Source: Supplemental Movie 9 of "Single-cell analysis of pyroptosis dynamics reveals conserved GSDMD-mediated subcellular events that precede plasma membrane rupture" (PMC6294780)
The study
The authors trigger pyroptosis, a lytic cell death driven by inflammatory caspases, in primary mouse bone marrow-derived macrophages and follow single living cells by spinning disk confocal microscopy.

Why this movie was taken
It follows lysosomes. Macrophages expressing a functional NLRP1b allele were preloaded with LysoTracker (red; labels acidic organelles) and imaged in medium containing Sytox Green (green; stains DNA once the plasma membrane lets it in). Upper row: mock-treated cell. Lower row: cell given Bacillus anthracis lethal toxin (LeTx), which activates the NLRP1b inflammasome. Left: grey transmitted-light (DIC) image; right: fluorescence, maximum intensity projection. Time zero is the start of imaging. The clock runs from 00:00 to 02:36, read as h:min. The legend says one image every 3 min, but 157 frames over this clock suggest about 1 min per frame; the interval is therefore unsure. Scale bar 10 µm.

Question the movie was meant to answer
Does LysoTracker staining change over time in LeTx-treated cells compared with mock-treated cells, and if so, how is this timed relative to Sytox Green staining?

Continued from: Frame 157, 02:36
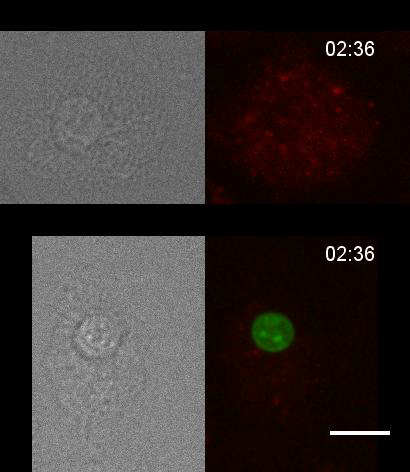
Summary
Macrophage lysosomes depend on V-ATPase proton pumping, which traps LysoTracker, while a sealed plasma membrane excludes Sytox Green. From other work, LeTx activates NLRP1b, then caspase-1, which frees gasdermin D to form pores; none of these steps is labelled here. Until about 01:20 the LeTx-treated macrophage behaved as a living cell: it crawled, reversibly contracted and respread, and moved charged vesicles over as much as 8-9 µm, much like the mock-treated cell. By 01:24 its outline had rounded and sharpened. Its brightest acidic vesicle vanished between 01:24 and 01:25, total LysoTracker fell to about half by 01:27, and the nucleus became a compact, textured disc at 01:26. A clear bubble then ballooned beside the nucleus from 01:28, reaching 13-14 µm before fading by about 01:41. Nuclear Sytox Green began rising at 01:29, was clear by 01:34, had reached about 60% of its final level at 01:47 and flattened only after about 02:25. Vesicle movement had stopped, probably because ATP collapsed. The flattened remnant persisted to 02:36 with its DNA contained. The mock-treated macrophage kept moving, retained acidic vesicles and excluded Sytox Green throughout.

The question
Yes. The LeTx-treated cell holds LysoTracker for over 80 minutes, then loses about half within 3 minutes (01:24-01:27), just before a membrane bubble (01:28) and detectable nuclear Sytox Green (01:29-01:30). The rest fades over the following tens of minutes. The mock-treated cell dims modestly, mainly early and perhaps through bleaching, but keeps its puncta and stays Sytox-negative. One-frame dips at 00:04 and 02:07 are illumination changes, not lysosomal events. Frames at 00:48, 01:24, 01:27, 01:30, 01:47 and 02:36 show this best. The movie answers clearly for this pair of cells, but partly in general: it shows one cell per condition, the frame interval is uncertain, and weak Sytox entry could be missed. A FlaTox-treated macrophage in another movie of the study shows the same order, with LysoTracker lost 3-6 minutes before Sytox Green. Neither movie can distinguish lysosomal rupture from lost acidity, or show that lysosomal failure causes lysis.

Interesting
1. The nucleus becomes a compact disc of about 7 µm by 01:26, before detectable Sytox entry. Ion flux, cytoskeletal collapse or chromatin condensation could cause this. I am fairly sure of the shape change, less of its order because focus varies. A histone reporter with calcium and potassium sensors, in gasdermin D-deficient and control cells, would test it.

2. Lysosomal loss is uneven: the brightest tail-end punctum disappears within a minute while a punctum 3 µm away keeps its signal, survives the collapse of the haze and is still faintly visible at 02:36. Acidic vesicles may differ in membrane stability or proton leak. Confidence is moderate for the difference and low for its cause, since exocytosis could remove a vesicle and LysoTracker can linger on lysosomes of dead LeTx-treated macrophages (PMC2775945). Galectin-3 recruitment, luminal dextran and a ratiometric pH probe would separate rupture from deacidification.

3. A membrane bubble grows to its full size in about three minutes, yet Sytox Green takes nearly an hour to level off and the DNA stays contained. Entry may be restricted by pores rather than sudden rupture; in other pyroptotic macrophages larger dyes enter more slowly (PMC5682879). The slow rise is clear; its cause is uncertain, since slow DNA binding could also contribute. Compare differently sized dyes and LDH release, with and without NINJ1 or glycine.

